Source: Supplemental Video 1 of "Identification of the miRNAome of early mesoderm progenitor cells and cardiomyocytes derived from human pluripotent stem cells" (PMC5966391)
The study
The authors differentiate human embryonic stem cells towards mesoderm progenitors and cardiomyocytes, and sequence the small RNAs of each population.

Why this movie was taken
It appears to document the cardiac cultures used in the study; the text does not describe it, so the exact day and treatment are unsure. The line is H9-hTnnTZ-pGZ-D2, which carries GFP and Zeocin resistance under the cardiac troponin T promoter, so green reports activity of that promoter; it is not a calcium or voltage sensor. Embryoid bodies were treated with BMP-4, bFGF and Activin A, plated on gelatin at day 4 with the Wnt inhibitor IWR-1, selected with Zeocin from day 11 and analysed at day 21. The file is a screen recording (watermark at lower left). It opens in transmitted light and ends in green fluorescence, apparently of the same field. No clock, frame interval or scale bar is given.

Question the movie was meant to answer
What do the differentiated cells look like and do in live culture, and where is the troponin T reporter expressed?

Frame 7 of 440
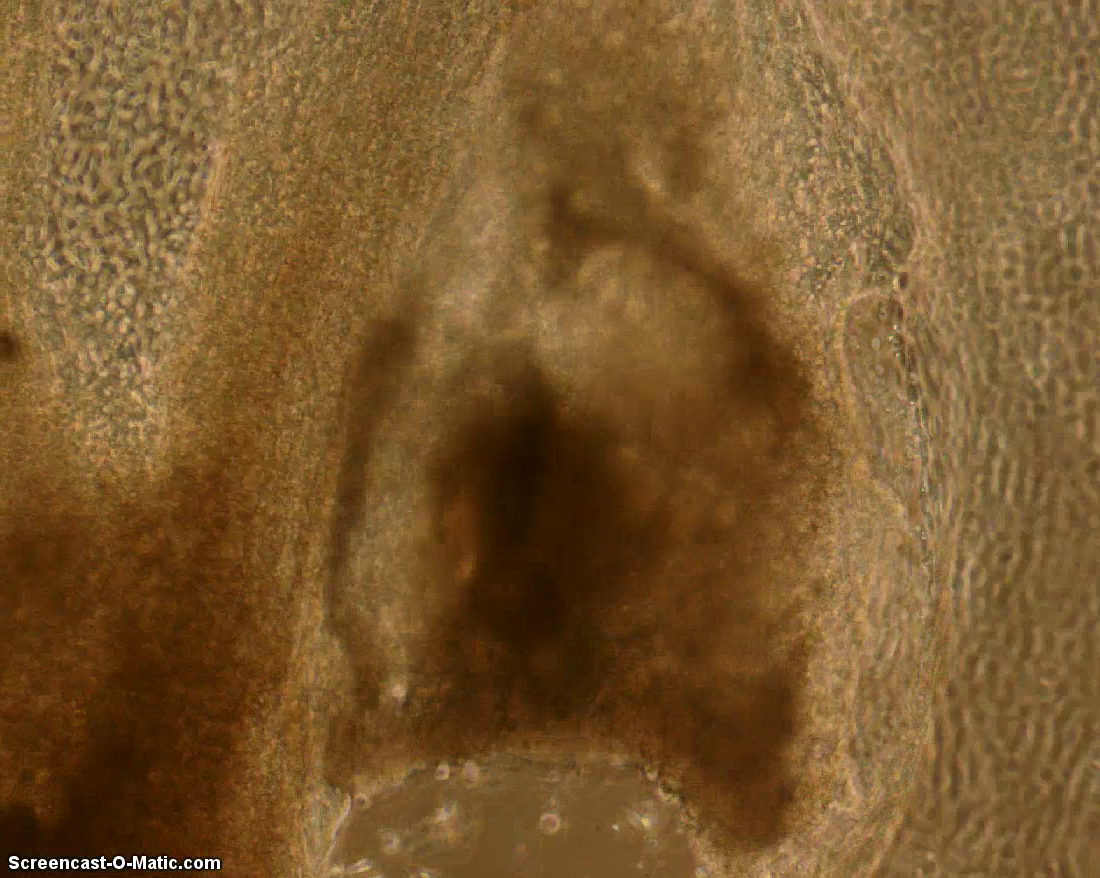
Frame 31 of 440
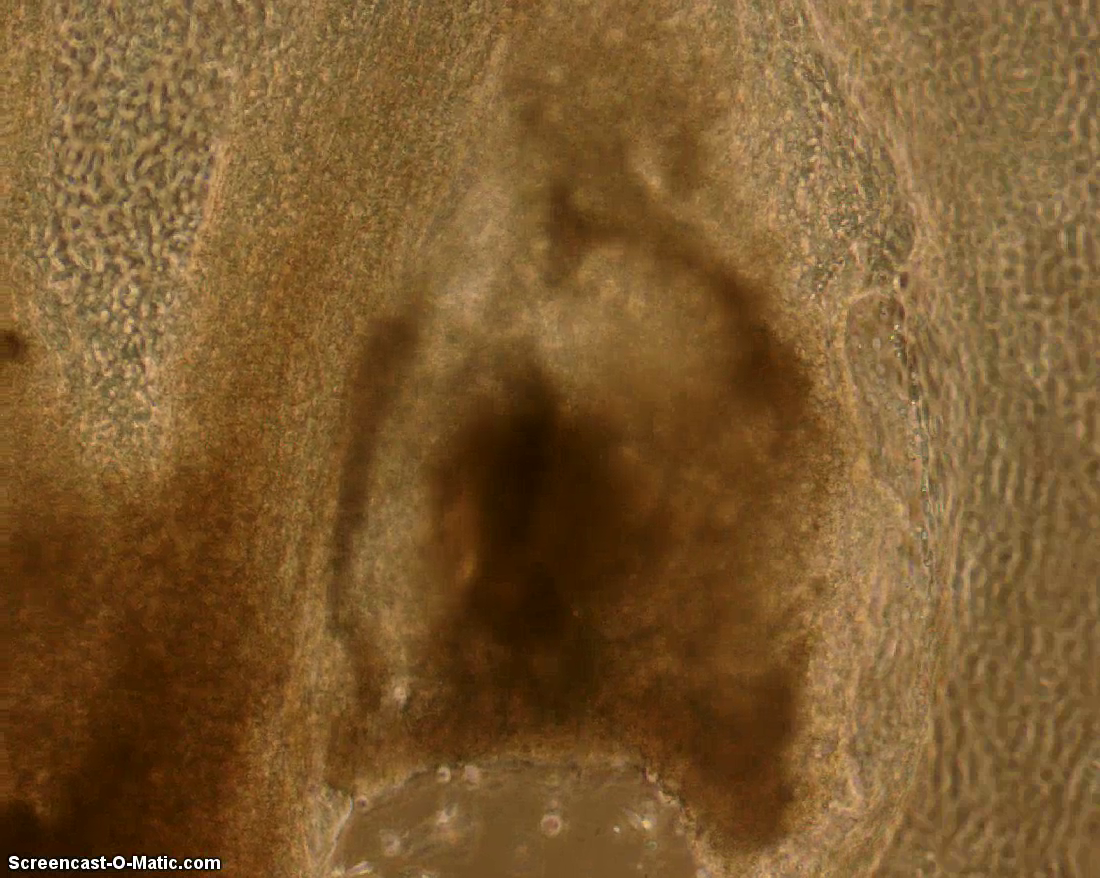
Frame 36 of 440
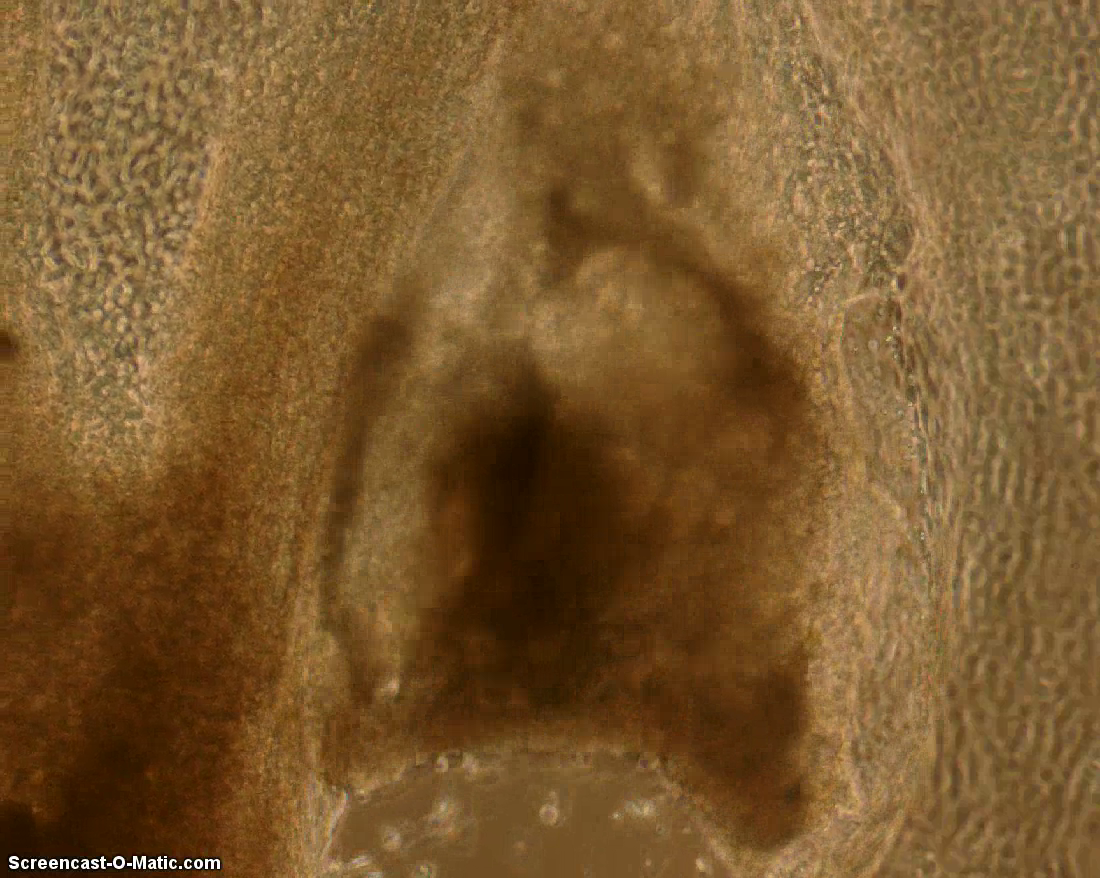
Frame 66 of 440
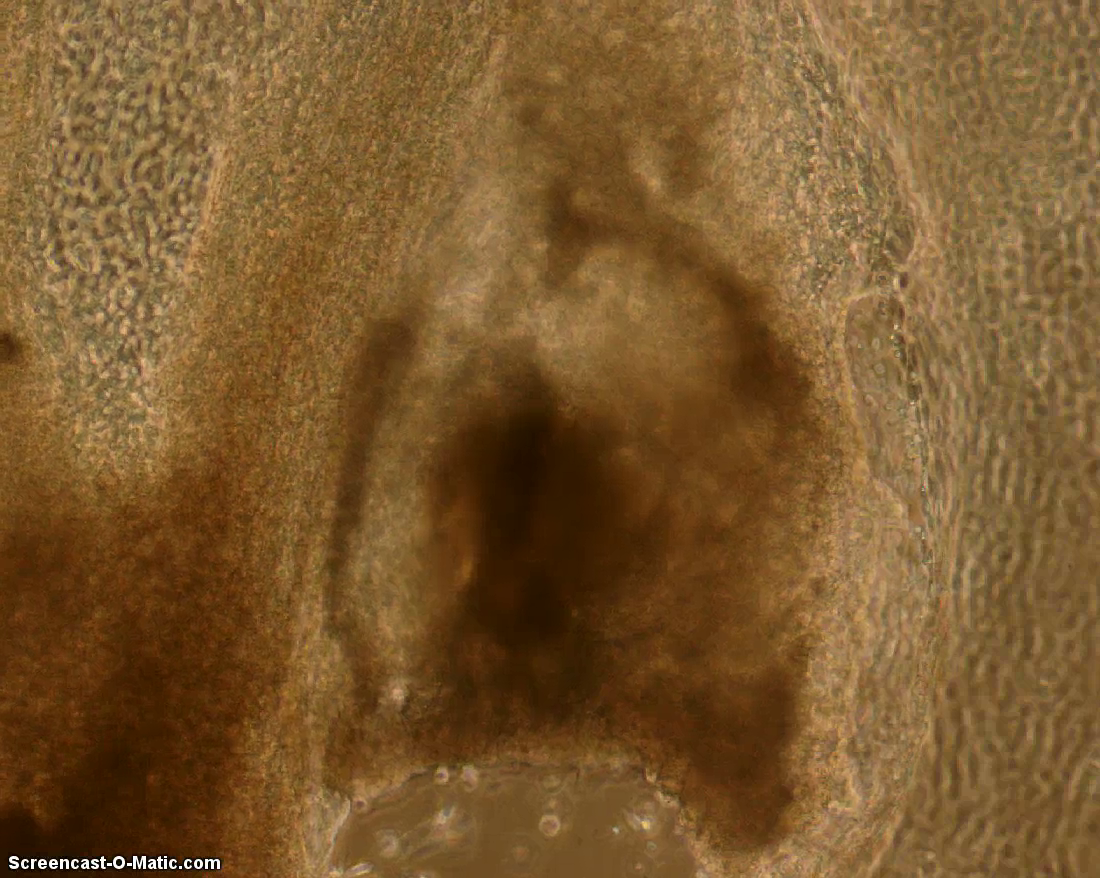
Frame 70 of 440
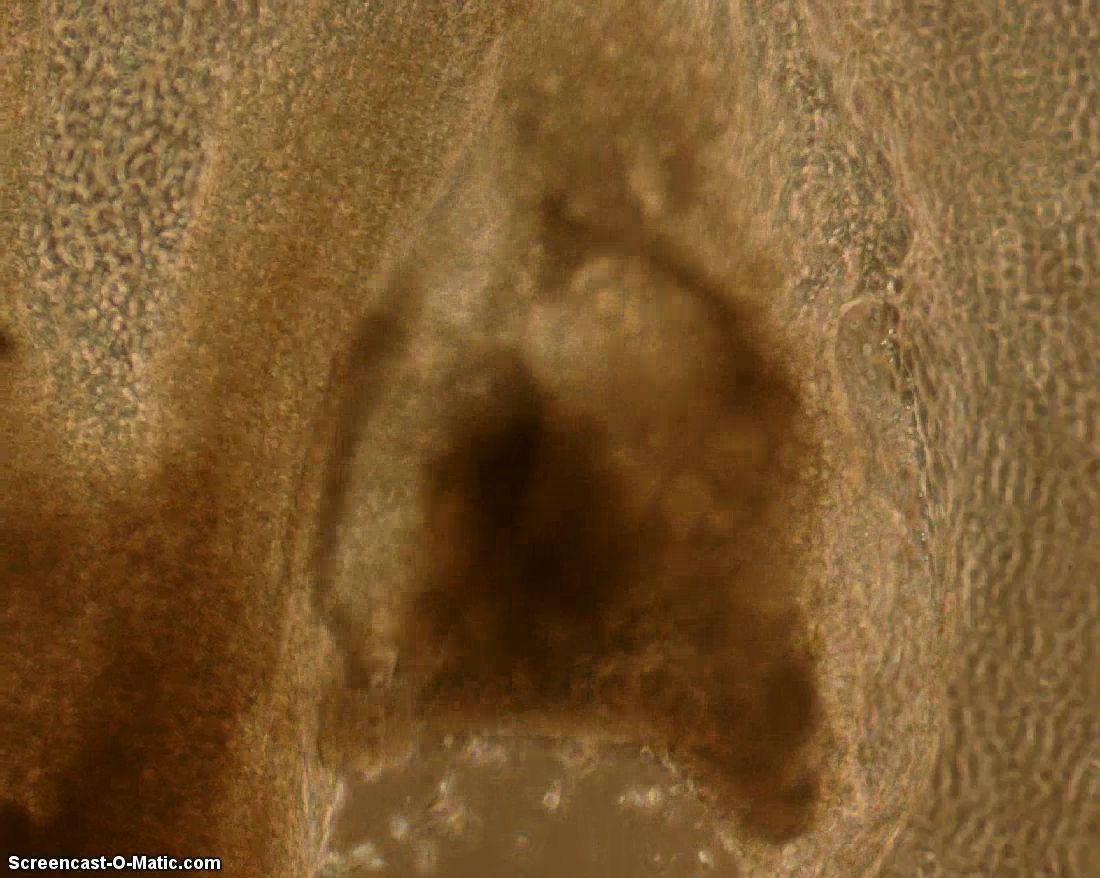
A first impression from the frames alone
Two touching tissues keep different beat periods and slide through nearly all relative phases without locking. Frames: in transmitted light the main mass beats every 33-36 frames (about 33, 67, 101, 136, 171), while the neighbour swings toward it every 27-29 (5, 32, 60, 88, 116, 145). The lag from main beat to next swing shrinks from about 27 to 8-9 frames. Each mass visibly moves the other, so force crosses the border. Knowledge: gap-junction-coupled cardiomyocytes normally adopt one rhythm. Inference: the bordering cells transmit force but little or no current, so mechanical coupling at this strength is not enough to entrain the two pacemakers. The movie may hold a natural test of mechanical against electrical synchronisation, which the background does not mention.

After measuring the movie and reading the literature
Two beat rhythms share one heart-cell culture
In one filmed culture, a glowing clump of lab-grown human heart tissue beats at its own pace while the darker tissue beside it is moved at a faster pace, and across the five or six beats that can be timed well the two rhythms slide past each other instead of locking.

No test of electrical coupling can be run on this movie, and its only source is one field filmed for a few beats. Within that limit the two rhythms are real. In transmitted light the green embryoid body contracts every 34.55 frames (5 timed beats) and the flank swings right every 27.9 (6 swings). In all 5 well-timed swings the lag after the last main beat falls by about six frames, from 33 to 9, covering about 70% of a cycle. The right of the field is still to within 0.1 pixel, which rules out stage motion, and recorder stalls cannot shift two motions that share the same frames.

Motion crosses both ways: the swing shifts the body core by 5 pixels and the main beat shifts the flank by 12. In transmitted light 4 of 4 main intervals stay within 33.7-35.3 frames whatever the swing's phase. The fluorescence segment is less clear and partly goes against free running. Main intervals there vary from 27 to 34 frames, and the four that contain one swing lengthen in order with its lag; with the fifth included the trend is weak (rho 0.4, p = 0.5), and images renew only every 2-3 frames. After a brightness step at frame 354/355, possibly a cut, intervals of 15 and 62 frames appear. With a period ratio near 5:4 and about one such cycle per segment, weak locking cannot be excluded.

The first reader's picture of two touching beating tissues is only partly supported. The flank shows no troponin-reporter green in any fluorescence frame, though the display may clip faint signal. Its motion is largest at the left frame edge and fades rightward, and band and right rim shorten as much as the flank overall. This favours a faster beating area outside the picture pushing passive tissue. However, a narrow strip of the flank shortens 2.9-4.3% in 4 of 4 swings and its neighbour about 0%, while a synthetic smooth push gives an even 1.5-1.7%. Some local contraction, or a softer spot, remains possible, so I hold the outside source at about 60%. The elongated cells are not shown to be an insulating border.

The paper only mentions spontaneous beating; none of the figures or supplements examined shows this culture. Unsynchronised groups of heart-cell clusters are known, and mechanical pacing can need minutes. What remains is one more example, with mutual displacement measured. A wider field with calcium imaging for many minutes, and a cut between the tissues, would decide the cause.

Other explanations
(1) The flank itself contains contracting muscle, as the first reader assumed: about 30%; for: the 2.9-4.3% strip, 4 of 4 swings; against: no reporter green, and the left frame edge itself moves right. (2) Weak coupling, including near 5:4 locking or partial phase modulation: about 20% (not exclusive with the others); for: period ratio 1.24 and about 1.25, a clip of about one 5:4 cycle, and ordered main intervals in 4 fluorescence beats; against: even slide and near-constant intervals in transmitted light (4 of 4). The equal ratio would also follow from a changed playback rate. (3) One rhythm plus an echo: excluded, lag moves from 33 to 9 frames. (4) Stage shake: excluded, right field still. (5) Recorder timing faults: real (frozen frames, step at 354/355), but cannot create a lag slide between two motions in the same frames; they can explain the odd intervals after 354. (6) Slow mechanical entrainment over minutes: compatible, untested.

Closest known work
Nearest: PMC13405318 (opened, passages): heart-cell clusters in 16 videos are not globally synchronised but form local synchronous subgroups; same phenomenon of unlocked beating areas in one field. What differs here: two areas joined by tissue that visibly carries motion both ways, one field only. PMC3123623 (opened, passages): fibroblasts can connect two cardiomyocyte networks electrically, with synchrony lost for short periods; similar layout, electrical recording. PMC8313529 (opened, passages): two cardiac spheroids linked only mechanically synchronise under compression, with irregular spells and arrest; opposite outcome. PMC5797104 (opened, passages): theory of mechanical pacing with spontaneous, bursting and entrained regimes, and minutes needed to entrain; allows free running at weak drive. PMC4710702 (opened by keyword, no matching passage). PMC8178324 seen in search only. Left as new: the single example with measured mutual displacement.

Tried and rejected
Stage motion (right-field control still). Echo of one rhythm (lag slides). Third vertical rhythm (p = 0.23). Upper-left twitch as a separate pacemaker (fixed lag to swing in 5 of 5; hand-picked, so its p value is not used). Phase resetting: not seen in 4 of 4 transmitted-light intervals, but not rejected in fluorescence. Purely passive flank: weakened by uneven strain against synthetic controls. Exact 5:4 lock: undecidable from one cycle.

